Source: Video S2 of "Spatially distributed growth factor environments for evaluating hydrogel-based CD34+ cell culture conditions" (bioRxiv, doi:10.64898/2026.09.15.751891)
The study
The authors encapsulate human umbilical cord blood-derived CD34+ cells in fibrin hydrogel in a square microfluidic chamber, supply growth factors from channels along its four edges, and image the cells live for up to 5 days.

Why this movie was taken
It shows the Gradient condition for donor 4. Each channel carries one factor at 100 ng/mL: ANG-2 and SCF on opposite sides (x axis), TPO and IGF-II on the other two (y axis); the sides are not labelled in the frames. Seeding was 10 million cells/mL in 1 mg/mL bovine fibrin. Images are single-plane brightfield; Cellpose-detected cells are overlaid and coloured by local density, dark blue lowest to yellow highest within the image set (qualitative). Left: whole chamber, 7.64 × 7.64 mm, 50 µm high. Middle: a central region, 670 × 670 µm. Right: a bottom-right corner region, same size. Cell counts are printed above each panel. Clock is days:hours:minutes. Scans were roughly 8 min apart; jumps mark media changes (about days 1 and 3) and position resets. No scale bar.

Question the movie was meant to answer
How do cell number and local cell density change over time and across the chamber when each edge supplies a different growth factor?

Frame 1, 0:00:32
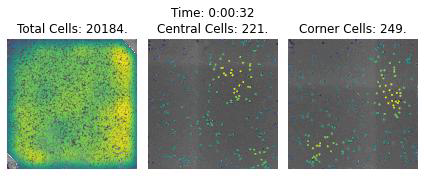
CD34+ cells from cord blood are a mix of hematopoietic stem and progenitor cells, held here in a thin fibrin mesh that mimics a soft niche and lets soluble factors diffuse through. From other work, SCF acts through KIT and TPO through MPL to support survival and division, IGF-II signals mainly through IGF1R, and ANG-2 binds TIE2, which some primitive cells carry. With one factor entering from each edge, every position should receive a different blend, so the experiment asks where cells persist, multiply or gather.

At 32 minutes the population is probably still close to how it was seeded, although the study reports that imaging began about two hours after seeding. The 221 central and 249 corner cells are close to the roughly 224 expected from the loading density, and most lie singly or in loose groups. The 20,184 total falls below the nominal 29,000 or so, perhaps from uneven filling or missed detections. Density is already patchy, highest along one side and near some corners. That is probably a casting pattern: if factors were supplied at seeding, proteins of this size would so far have spread only about a millimetre inward, and freshly isolated cord blood CD34+ cells in suspension first divide after 35 to 80 hours (PMC5531424). The sparse rim may partly reflect density smoothing at the boundary. This unevenness is the baseline for judging any later growth-factor effect.

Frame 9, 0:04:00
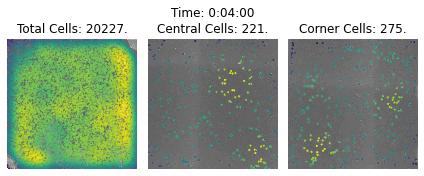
The CD34+ population is still holding its number at four hours, with no sign of net growth. The total rises to 20,956 by 2:24 and is back at 20,227 by 4:00, after a gap in sampling, while the central region stays between 215 and 231 and ends at 221. A change of about 4% is more likely cells moving into and out of the single focal plane, or changing detection, than division followed by death; the same donor's StemSpan chamber shows a similar small rise and dip over these hours.

The broad seeding pattern also persists, with the same dense side and dense patches. Within the corner region, cells rearrange locally: the patch furthest from the chamber centre loosens while another becomes denser. The corner count goes from 249 to a high of 289 at 2:08, then 275. Short-range crawling through the fibrin could explain this: in a companion movie of the same donor in StemSpan medium, many cells are elongated or lobed and change place between scans eight minutes apart. Focus may contribute.

By now, some six hours after seeding, the factors have probably diffused about two millimetres inward if they were supplied at the start, so central cells likely receive little and the gradients are still forming.

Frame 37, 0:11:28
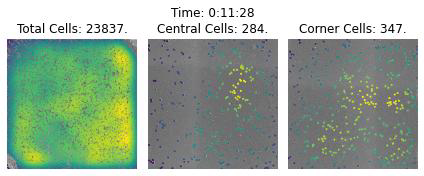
The population of detectable CD34+ cells now climbs steadily. After a further 3% dip to about 19,630 near 4:32, the total rises at every sample to 23,837, about 18% above the four-hour count and too sustained to be the earlier fluctuation. The central region gains from about 6.5 hours, reaching 284, and the corner reaches 347.

Division is a plausible contributor. Freshly isolated cord blood CD34+ cells in suspension usually take more than a day to divide (PMC5531424), but in the same donor's StemSpan gel some round cells split into pairs within about three hours of imaging, so part of this population may already be cycling. Cells moving into the focal plane or becoming easier to detect as the image brightens could add to it; enlargement is unlikely, since the study reports that mean cell diameter falls during culture. The StemSpan chamber gains a similar fraction over these hours, so the rise is not peculiar to the gradient.

The centre and corner regions gain similar fractions (29% and 26%), so there is no clear advantage near the channels, although the wider quadrant around the dense corner has gained roughly twice as much as the opposite one since the start. Factors have probably only begun reaching the centre. The dense side and corners persist. In the central region, one patch persists while a second loosens, consistent with short-range crawling; the corner's patches shift too much between samples to show directed gathering.

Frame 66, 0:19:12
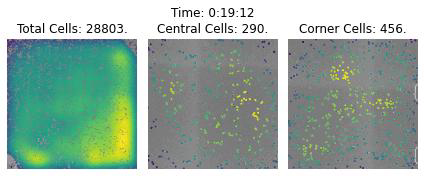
The CD34+ population is now gaining unevenly: the total climbs at every sample, about 21% to 28,803, and the corner rises about 30% to 456, while the centre gains roughly half as much, settling near 300 to 310 from about 16 hours. Its final 290 is one low sample. The tilt toward the corner is therefore real but smaller than the endpoint counts suggest.

The interior dense patch fades mainly relative to the edge, since central numbers have risen; cells leaving the centre for the edge is therefore not needed to explain the corner's gain. The dense side and nearby corners now stand out, and a focus along the adjoining edge is strengthening. The quadrant around the dense corner holds about 1.5 to 1.6 times its starting number, the opposite quadrant about 1.3 times, so cells gain everywhere but fastest here. Cells there may be responding to the factors entering nearby, or may benefit from a crowded start or fresher medium.

The total has only now reached the nominal seeding number, so improving detection could still explain much of the rise. Divisions probably contribute but are not resolved here.

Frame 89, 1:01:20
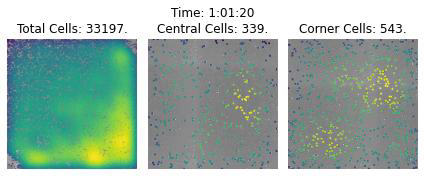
The CD34+ population probably now includes new cells from division. The total rises at nearly every sample, 15% in six hours to 33,197, and now exceeds the nominal 29,000 loaded by about 14%, which better detection alone would not explain unless loading was underestimated or objects were overcounted. The implied doubling time, near 30 hours, suits cycling progenitors, but the rate barely differs from the previous interval, so no abrupt start of division is visible.

The corner gains about 19%. The centre's 17% is exaggerated by a low starting sample: averaged over neighbouring samples it gains about 9%. The corner is therefore still pulling ahead, and the wider chamber agrees, with the quadrant around the dense corner growing faster than the opposite one.

Crowding shifts along the dense border: the long dense band contracts toward the corner while the focus along the adjoining edge strengthens until it matches the one on the dense side. In the corner region, two patches persist for hours and broaden. Local proliferation, crawling or both could sustain them; without cell tracks or labelled channels, attraction to a particular factor remains a guess.

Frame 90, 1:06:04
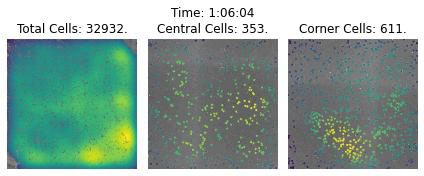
The CD34+ population shows no net gain over this interval: the total goes from 33,197 to 32,932. At the earlier rate, with a doubling time near 30 hours, almost five hours should have brought it to about 37,000. Division may have slowed or been offset by loss, but a changed focal plane is also likely: the image darkens abruptly, and the timing fits the day 1 media change and position reset. The same donor's StemSpan chamber also gains almost nothing across this gap (54,239 to 55,234), so a shared effect of the exchange, by handling or refocusing, is more likely than a response to these factors. The count therefore neither confirms nor rules out the division inferred earlier.

The large-scale pattern survives. Cells remain densest in two foci flanking the same corner, while the band along that side breaks into separate foci, including one near its middle, and the interior becomes relatively denser. Fresh medium would renew the factors at every edge, but no directed response to one is evident.

The corner gains 13% to 611 and the centre 4% to 353. Their patches are rearranged too extensively to tell crawling or local proliferation from a shifted field, so the corner's larger gain is only tentative.

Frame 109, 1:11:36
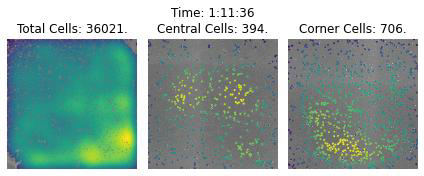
The CD34+ population is growing again: after a small initial dip the total climbs with few reversals, 9% in five and a half hours to 36,021, so the earlier stall was not lasting. Division is the likely main source, now with a doubling time near 43 hours rather than 30. The image also brightens steadily through the interval, so drifting focus or easier detection may contribute.

The increase favours the already crowded corner. The two foci flanking it persist and strengthen while the interior and far side fade relative to them, although the far side still gains cells. The corner region gains about 17% (706 at the end, a low sample after 745), and the centre about 11% to 394, with little gain after about 1:08:41. The corner now holds 1.8 to 1.9 times as many cells as the centre, against 1.1 to 1.2 at the start.

One dense patch persists in the corner region but keeps changing shape, whereas central patches rise and fade over an hour or two and recur in the same few places. That suggests motile cells, with division or retention sustaining the corner patch; a specific factor's role remains unproven.

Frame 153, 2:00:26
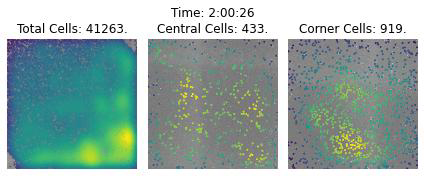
The CD34+ population is still expanding, but more slowly, and reaches a plateau. The total gains 11% in the first six and a half hours, keeping the earlier doubling time near 43 hours, then only 3% over the next six and a half, peaking at 41,464 near 1:23:00 and ending at 41,263. The same donor's StemSpan chamber keeps growing well beyond this, from about 62,000 near the start of this interval to 76,622 by 2:01:36, so the slowdown is not shared by every chamber: depleted or insufficient factors, fewer cycling cells or rising death in the gradient could each cause it. Focus remains a lesser candidate.

The corner departs from this slowdown, rising about 20% when neighbouring samples are averaged (919 at the end is a high sample), while the centre reaches 452 twice, then falls back to about 420 to 430. The corner now holds 2.1 times as many cells as the centre, and the foci flanking it stand out further as the interior fades. Local proliferation, inward migration or better retention could produce this; neither crowding nor a particular factor can be singled out.

The corner's main patch persists throughout. Central patches also recur in roughly the same places, although their cells keep rearranging.

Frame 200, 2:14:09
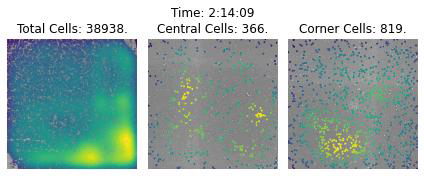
The CD34+ population has stopped expanding. The detected total holds near 41,200 until about 2:02:30, then declines irregularly, 6% in all to 38,938. If real, this means that loss now exceeds division, perhaps because factors supplied at the day 1 media change are running down. The same donor's StemSpan chamber gains about a fifth over these hours, so the decline belongs to this chamber; a progressively brighter image leaves drifting focus and missed cells possible as well.

The corner no longer escapes the slowdown. It falls from roughly 890 to 820, mostly between 2:05:06 and 2:09:29, then levels off; the centre falls about 13% to 366, mostly in the first five hours. Their ratio of 2.2 is therefore maintained by a smaller loss, not by growth. Across the chamber the loss is likewise greater in the interior and in the quadrant opposite the dense corner, where the gaps between marked cells widen, than around the corner itself.

The two foci flanking the corner persist, as does the corner region's main patch, while its smaller upper patch disperses early and begins to return by about 2:11. Central patches fade and re-form, consistent with motile cells. Retention or local survival could preserve this crowding, but no factor can be singled out.

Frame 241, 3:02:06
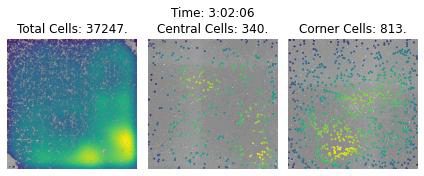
The CD34+ population is still shrinking slowly as a whole, but the corner is holding steady. The detected total slips 4% in 12 hours to 37,247, with repeated small reversals. The centre loses 7%, all of it by about 2:20, then stays near 340, while the corner fluctuates between 773 and 843 and ends at 813. Corner cells may be balancing division against loss, gaining arrivals or simply surviving without dividing.

The loss is concentrated in the territory opposite the dense corner and in the interior, each down about 7%, where the unmarked gaps between cells widen, while the quadrant around the dense corner changes by only about 1%. Cells there may be dying, leaving, or escaping detection as the image drifts. Better access to medium or local cell-to-cell support could protect the crowded cells, but no factor can be singled out.

The corner's upper patch re-forms by about 2:16, loosens, then returns by 3:00. This suggests a recurrent gathering site for motile cells, while the main patch remains throughout.

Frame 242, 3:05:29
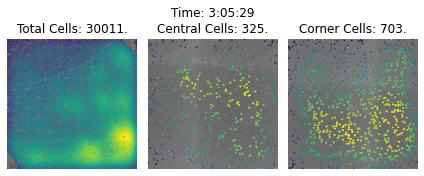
The CD34+ population probably did not lose a fifth of its cells in under three and a half hours, although the detected total drops 19% to 30,011. The previous decline took 12 hours to reach 4%, and this step coincides with an abruptly darker image and the expected day 3 media change and position reset. The same donor's StemSpan chamber shows no such drop across its gap (103,747 to 103,999), so the exchange does not inevitably cost cells. Changed focus or detection in this chamber is the simplest cause, though washout of loosely held cells or death triggered by the exchange cannot be excluded.

The apparent loss is broad: about a fifth in the quadrant around the dense corner and in the one opposite, less in the interior. It therefore does not single out the sparse territory.

The two foci flanking the corner survive, so this crowding is robust to the disturbance, while an interior focus becomes relatively denser. The corner falls 14% to 703 and the centre 4% to 325, still a 2.2-fold difference. Their patches are broadly rearranged, but a shifted field could mimic migration, and no response to renewed factors can be identified.

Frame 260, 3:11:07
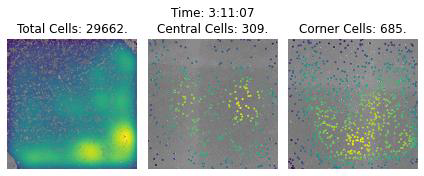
The CD34+ population is holding steady in total but still redistributing: the detected total drifts only 1%, from 30,011 to 29,662, and moves both ways in between. After the day 1 exchange, growth resumed within about this time, and the same donor's StemSpan chamber keeps expanding over these hours, so a rebound is so far missing here. The cells may have become less responsive as they matured, or division may be balanced by loss, neither of which the movie can show.

The steady total conceals a shift. Detected cells thin out further in the territory opposite the dense corner, by roughly a tenth, and the unmarked gaps between them widen, while the quadrant around the dense corner edges up. Cells in the far territory may be dying, leaving or going undetected as focus drifts.

The focus along the adjoining edge strengthens while the interior one fades, so crowding remains peripheral. The corner varies only between 672 and 706, yet its dense patches merge, spread and split again within hours. Such reshuffling at near-constant number suggests short-range motility, not proliferation. The 2.2-fold corner excess persists, with no factor singled out.

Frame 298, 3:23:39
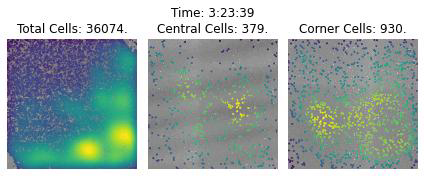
The detected CD34+ population rises again, but only in part of the chamber. The total climbs from 29,662 to 36,054 in about eight hours, starting at once, peaks at 36,660 near 3:20:30 and then stays flat. A delayed return to division after the medium change is possible, since the rise implies a doubling time near 28 hours. However, one 19-minute step adds 3%, too fast for division at that rate, the total only approaches the 37,247 present before the exchange, and the optical background becomes banded, so recovered detection probably contributes.

The quadrant around the dense corner gains about 30 to 40%, whereas the opposite quadrant loses another tenth and falls back toward its seeding number. A uniform recovery of detection would not do this, so local growth, retention or arrivals near the corner, with loss or missed cells far from it, are all plausible. The corner region gains about 29% when averaged (930 at the end is a high sample), still rising through the plateau and back to its day 2 level; the centre gains about 18% to 379, with a high of 400. Their ratio is about 2.4.

The focus along the adjoining edge catches up with the one on the dense side, and a third focus near the middle of that side strengthens. The corner's inner patch strengthens while its outer patch forms and loosens, consistent with motile cells. No factor can be singled out.

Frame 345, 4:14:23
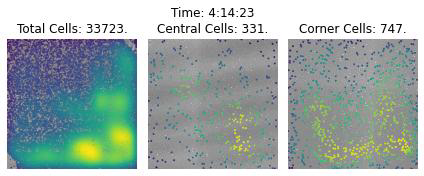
The CD34+ population is contracting again. The total holds near 36,000 until about 4:02, falls to 33,848 by 4:09, then nearly levels, ending at 33,723. The day 1 exchange was also followed by a rise, then decline within roughly a day. The same donor's StemSpan chamber keeps growing over these hours (129,596 at 4:02 to 138,866 at 4:14), so the repeated decline is particular to this chamber. Fading or insufficient factors could tip division below loss, but focus drifting after each reset would follow the same cycle.

The corner loses most, from about 900 to 750, with some two-thirds of the fall by 4:04; its decline begins slightly before the total's, so dispersal out of that field may contribute alongside loss. The centre fluctuates and loses about 10% (331 at the end is a low sample), leaving the ratio near 2.2.

The corner's inner patch disperses by about 4:07, and from about 4:10 crowding repeatedly takes the form of an arc around a sparser middle, filling in and reopening between samples, probably through crawling. The two foci flanking the chamber corner persist, the one on the adjoining edge now slightly denser, but attraction to any one factor remains unproven.

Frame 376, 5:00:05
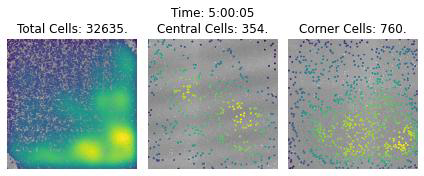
The CD34+ population ends the movie near a slow-loss plateau: the detected total drifts down 3% in almost ten hours to 32,635, so loss slightly exceeds division or focus is still drifting. The corner stays between 727 and 783 and ends at 760. The centre stays near 345 with no trend; single samples of 386 at 4:20:57 and 313 at 4:23:47 are brief fluctuations, as cells crossing the field or focal plane could produce.

The corner's arc proves temporary, its sparse middle refilling by about 4:18 before crowding regroups into a broad inner patch and an outer one. One central patch persists while its neighbour comes and goes. Such turnover at nearly constant number supports crawling.

Since the start, detected cells have risen about 1.6-fold overall and in the centre, but about threefold in the corner. The quadrant around the dense corner holds two or more times its starting number, while the opposite quadrant, after peaking on day 2, is back at about its starting level. The two foci flanking the corner endure, with the one on the originally dense side again slightly the stronger, and a weaker third focus near the middle of that side. Local growth, retention and migration all remain possible, and casting, medium access and factor blend cannot be separated here.

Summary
Cord blood CD34+ cells include progenitors that can survive, divide and crawl in fibrin. Factors diffusing from the edges should create a different blend at each position. Detected cells stayed near 20,000 for about five hours, then rose to 33,197 by 1:01:20 and a plateau near 41,300 by about 1:23. Division probably contributed, perhaps from early on, since cells of this donor divide within hours in a companion StemSpan gel; detection may also have improved. The total slipped to 37,247 by 3:02:06, dropped abruptly to 30,011 around the day 3 exchange, probably largely from focus or detection, and recovered to about 36,000 by 3:18:57. It ended at 32,635.

Cells became increasingly concentrated around one corner. The corner region went from 249 to about 890 near 2:00:26 and ended at 760; the centre went from 221 to about 420 and ended at 354. The quadrant opposite rose until day 2, then thinned back to about its starting number. Two foci flanking the corner lasted to the end, while smaller patches formed, merged and loosened within hours, consistent with motile cells rearranging.

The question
The movie answers this partly. Detected number rises, peaks near day 2, then falls with a partial recovery, while density becomes strongly uneven. The corner-to-centre ratio grows from 1.1–1.2 (0:00:32) to 1.6 (1:01:20) and 2.1 (2:00:26), then stays near 2.2 (3:11:07; 5:00:05). Density colours are qualitative, and focus affects counts.

The movie does not show which factor causes the pattern. The sides are unlabelled, seeding was uneven, cells are untracked, and this is one donor. The same donor's StemSpan chamber helps: it grows almost throughout, from 30,112 to about 145,000, so the plateau and declines are particular to the gradient chamber. Its corner-to-centre ratio also rises, from 1.4 to 2.1, but it ends with crowding around most of its rim and a sparse centre. Edge enrichment therefore needs no gradient and may reflect medium access; the lasting bias to one corner, with an emptying opposite quadrant, is what the gradient chamber adds. Local division, retention and migration remain possible causes.

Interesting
1. Casting alone may not set the crowding. Two initially dense patches fade relative to the rest, a focus along the adjoining edge emerges during the first day and persists, and on day 3 to 4 the dense quadrant gains while the opposite one loses. A favourable factor blend, local flow or uneven detection could do this. Confidence: moderate for the pattern, low for the cause. Test: rotate factor assignments, include factor-free chambers, and image a diffusing tracer.

2. Number rises, then falls, after each medium exchange, whereas the StemSpan chamber keeps rising. Factor limitation could do this, as could refocusing followed by drift, since the image darkens at each exchange and brightens steadily afterward. Confidence: low. Test: vary exchange timing, acquire z-stacks with a nuclear label, and measure EdU incorporation and death markers.

3. Corner patches reshuffle while number barely changes (672–706 before 3:11:07), and some re-form nearby. Cells may crawl between preferred sites, through stiffer fibrin or signals from neighbours; crawling is directly visible in the companion StemSpan gel. Confidence: moderate for motility, low for preferred sites. Test: track labelled cells, image fibrin, and inhibit actin or CXCR4.

